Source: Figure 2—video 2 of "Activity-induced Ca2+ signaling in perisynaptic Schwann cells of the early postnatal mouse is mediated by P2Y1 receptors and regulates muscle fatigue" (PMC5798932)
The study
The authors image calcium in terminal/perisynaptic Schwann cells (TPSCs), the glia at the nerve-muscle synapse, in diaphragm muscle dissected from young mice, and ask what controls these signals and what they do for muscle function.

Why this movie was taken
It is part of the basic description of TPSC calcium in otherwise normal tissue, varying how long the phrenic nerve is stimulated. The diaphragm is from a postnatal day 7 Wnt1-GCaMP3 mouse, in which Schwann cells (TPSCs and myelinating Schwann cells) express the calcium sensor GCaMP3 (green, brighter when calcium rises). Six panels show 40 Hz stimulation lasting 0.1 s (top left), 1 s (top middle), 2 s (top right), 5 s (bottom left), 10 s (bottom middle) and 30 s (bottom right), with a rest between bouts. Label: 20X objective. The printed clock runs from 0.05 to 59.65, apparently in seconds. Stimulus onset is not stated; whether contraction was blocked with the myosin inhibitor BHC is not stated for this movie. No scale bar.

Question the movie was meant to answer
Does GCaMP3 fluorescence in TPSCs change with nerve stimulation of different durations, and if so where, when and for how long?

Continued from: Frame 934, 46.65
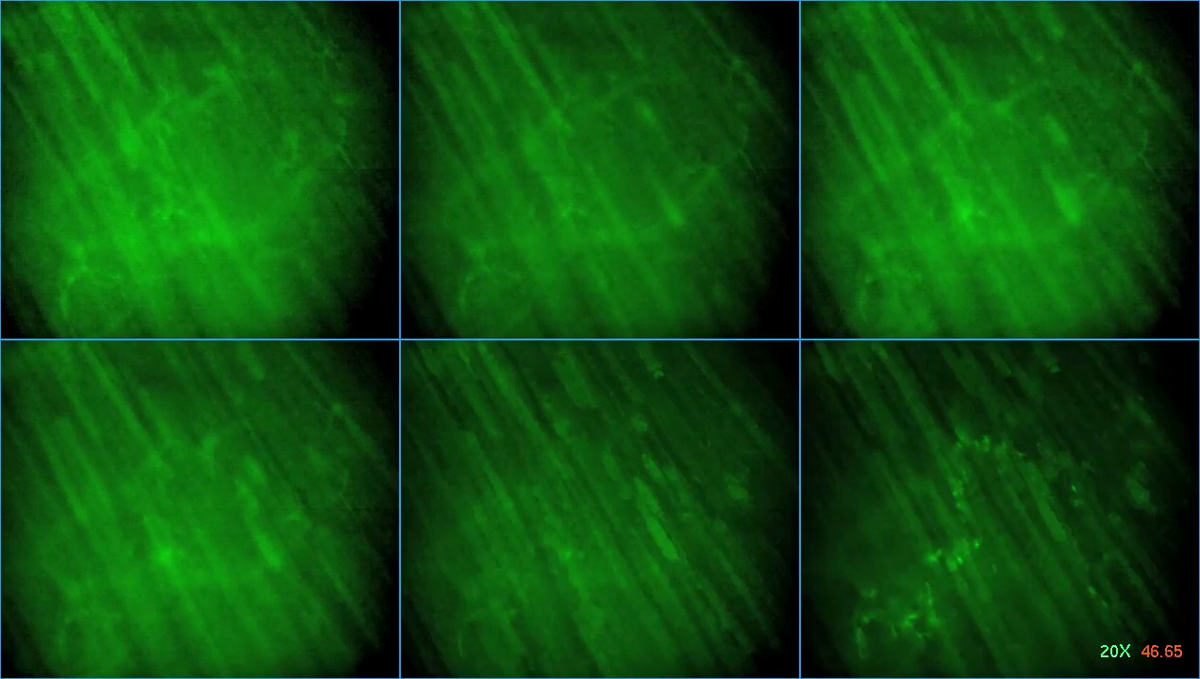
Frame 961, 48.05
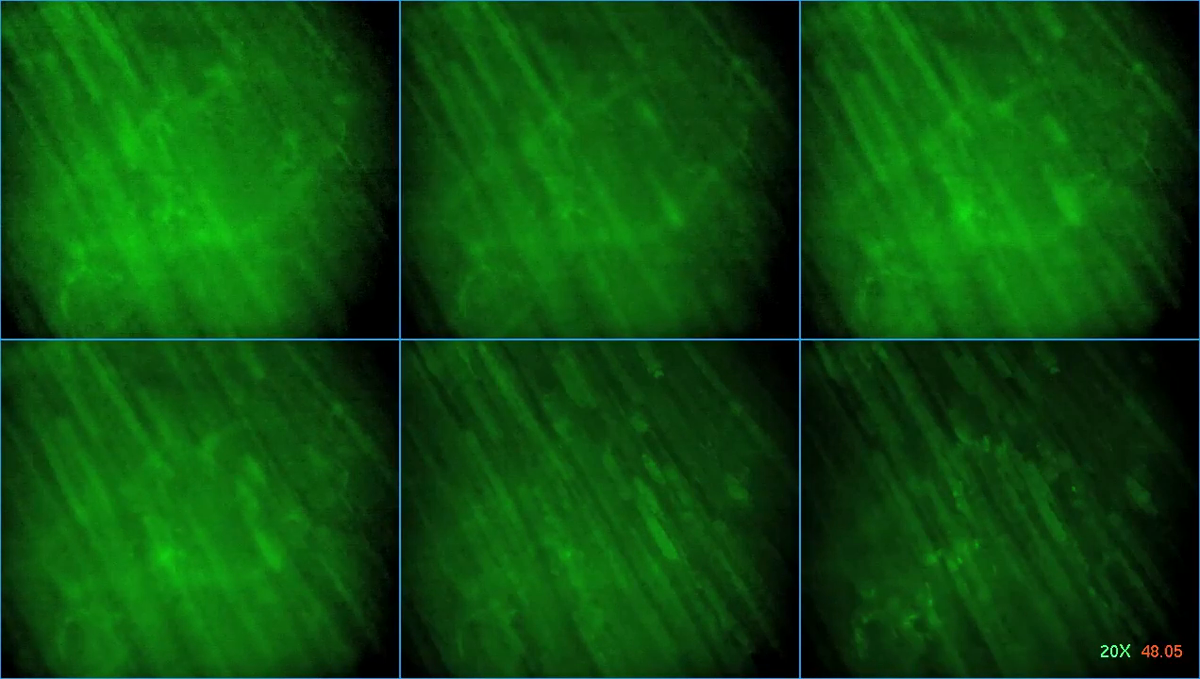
The TPSCs in the 30 s panel have begun to clear their calcium. GCaMP3 falls along the whole endplate band and in the side groups, fastest between about 47.3 and 48.3, and has roughly halved since the train ended, leaving many cells as weak points, with the densest clusters still above the surrounding fibers. The fiber outlines stay sharp and nearly in place, so this fall, unlike the earlier step, is not a focus change. It is also several times steeper than the slow fade during the train, which supports a late response kept up by ongoing transmitter release.

The cells dim in place and together, as expected if each one's pumps overtake a calcium supply that has stopped. With the train ending near 45.6, the signal is halved after about 2.5 to 3 s, sooner than the 4 to 5.5 s needed after 1 to 10 s of firing. These cells had already sagged before the train ended, so depressed release or desensitized receptors late in a long train could leave less lingering signaling; the movie cannot test this.

The endplate bands in the other panels stay at rest.

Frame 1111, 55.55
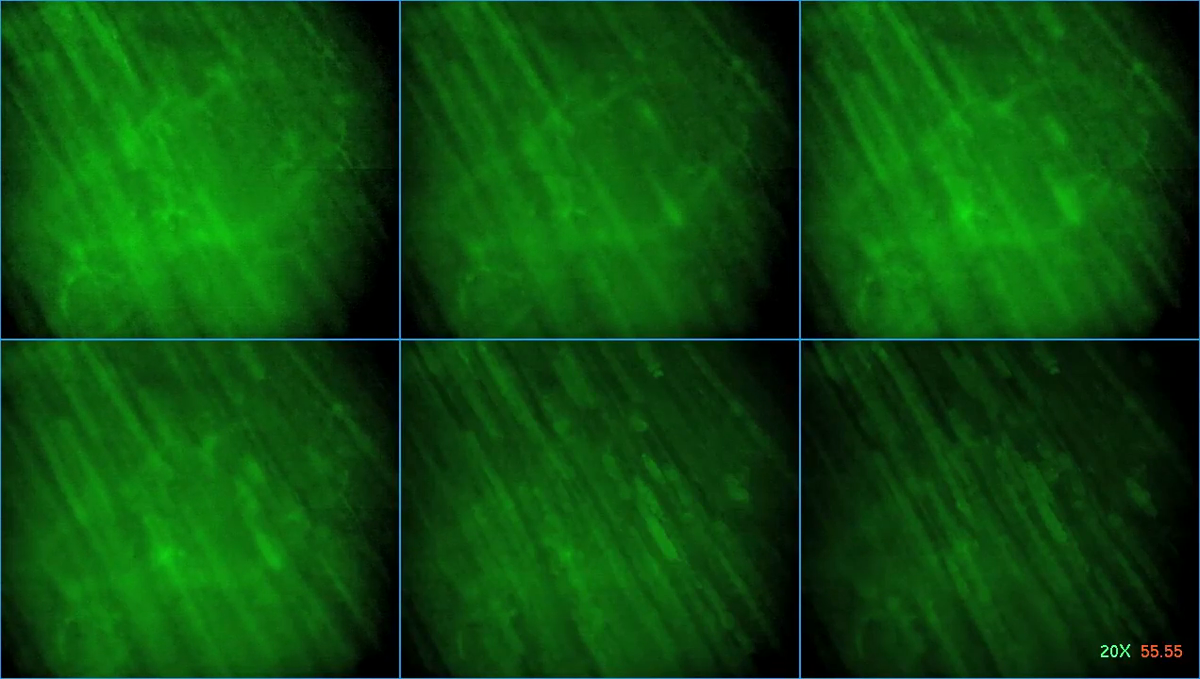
The TPSCs in the 30 s panel finish clearing their calcium, so all the evoked responses have now ended. GCaMP3 is past its steepest fall and declines ever more slowly between 48 and about 51 along the endplate band and in the side groups. Only a weak residue remains near 52, and by 55.55 the clusters have sunk into the fiber background. The fibers stay in focus and the elongated patches beside the band persist, which supports a real calcium fall and marks those patches as probable muscle background.

Counted from the train's end at 45.6, the cells lose nine tenths of what was left in about 6 s, against 7 to 9 s after 1 to 10 s of firing. The earlier start accounts for the difference: once the fall is under way, its pace is similar after every train, with a time constant near 2 s. Duration of firing therefore sets how long TPSC calcium stays up, but hardly changes how fast it is removed, suggesting the pumps are not overwhelmed by some 1,200 impulses. No endplate band rebounds. In the 0.1 s panel a single spot rises alone from about 48, peaks near 50.5 and fades by 54, probably another spontaneous rise.

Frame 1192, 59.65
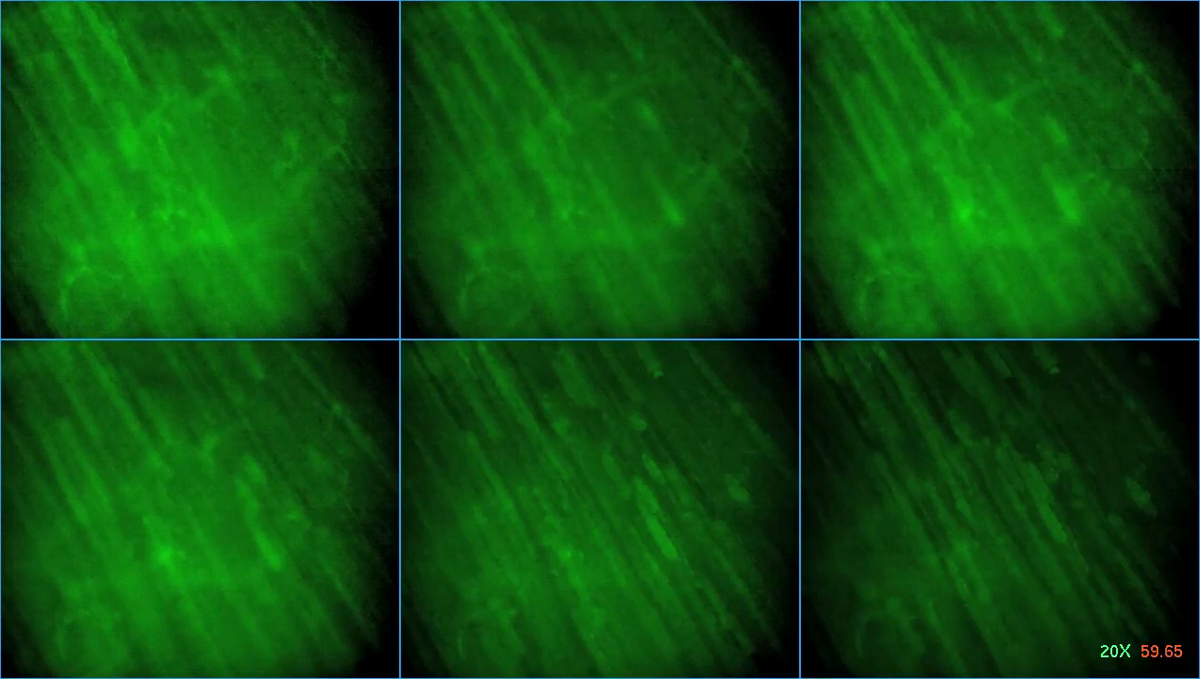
The TPSCs of the endplate band stay at rest in all six panels to the end of the movie. GCaMP3 does not rise again in the 30 s cells, now about 14 s past their train, so even a long bout leaves no visible after-response. In the 0.1 s panel the patch along a muscle fiber that rose alone near 32 brightens a second time and peaks near 57, so it can become active repeatedly without stimulation.

Taken together, these glia report the duration of nerve firing: a few impulses engage them weakly, 1 s recruits many along the endplate band, and longer trains hold their calcium up until several seconds after firing stops. During 30 s of firing the response does not stay flat but sags to well under half of its peak, so it reports that firing continues more faithfully than how much has occurred. Receptor-driven store release opposed by pumps would explain this, but nothing here tests the receptor, the calcium source or any effect on the muscle. The movie also shows one field, with stimulus times inferred from small fiber movements.

The elongated patches remain steady, which shows only that they do not follow nerve activity; calling them muscle background was firmer than the evidence allows.

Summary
TPSCs cap motor nerve terminals and can sense transmitter released during firing. In other preparations, muscarinic and purinergic receptors raise PSC calcium, partly from internal stores [PMC10224840]. These P7 glia were quiet as a population until about 16 s, apart from spontaneous rises in single cells. Muscle fibers shifted slightly at about 15.4 to 15.6 and relaxed near 16.6, 17.6, 20.65, 26 and 45.6 in the 1, 2, 5, 10 and 30 s panels, so a weak residual contraction marks the trains. About 0.7 to 1 s after onset, compact clusters raised GCaMP3 along a winding endplate band and in side groups.

The 0.1 s train produced only faint points. The 1 s cells peaked near 17.6 and largely faded by 23. The 2 s cells became brighter, and the 5 s cells cleared mainly between 24.5 and 27.5. The 10 s cells started late, were at half their peak at 29.85 and near rest by 34.65. The 30 s cells peaked near 20 to 22, then sagged during the train to about a third of peak by 45, fell fastest near 48 and were at rest by 55.55. Pumps presumably restored calcium after transmitter release stopped. No endplate band responded again by 59.65.

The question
Yes: TPSC fluorescence rises with stimulation, and longer trains keep it raised longer. The evoked rise is confined to compact endplate clusters, with no visible spread along nerve branches. It starts near 16 s; nine tenths of the signal is lost about 7 to 9 s after trains of 1 to 10 s and about 6 s after 30 s.

The movie answers clearly for where and for the ordering by duration: 16.85 shows recruitment, 29.85 shows only the 10 and 30 s bands still active, 35.85 and 42.05 show only the 30 s band, and 59.65 shows rest. It answers partly for exact timing and threshold, because train times come from fiber movement, the 10 s panel lags, and this is one field.

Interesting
Once recovery is under way, calcium falls with a time constant near 2 s after trains of 1 to 30 s, so clearance, or decay of receptor signaling, may not depend on firing history. I am moderately sure; fit decays with a recorded stimulus marker, then slow store pumps with a low dose of a SERCA inhibitor.

The 30 s response sags while the nerve is still firing, and less at the top of the band than in the side groups. The fiber background dims by about a quarter and focus drifts, so the size of the calcium fall is uncertain, but refocusing at 45.6 restores little. In another recording from this study, TPSC signals also faded well before the end of a 45 s train. Repeat with brief, spaced illumination to remove bleaching, then apply receptor agonist late in the train: a full response would point to reduced transmitter release, a weak one to tired receptors or stores.

Single spots brighten alone for about 4 to 10 s in every panel except 2 s, before stimulation or long after it. Some later answer the nerve, so they are probably TPSCs; others lie along fibers away from the band. I am fairly sure they are real, not of their cause; record longer at rest and block nerve firing with tetrodotoxin.

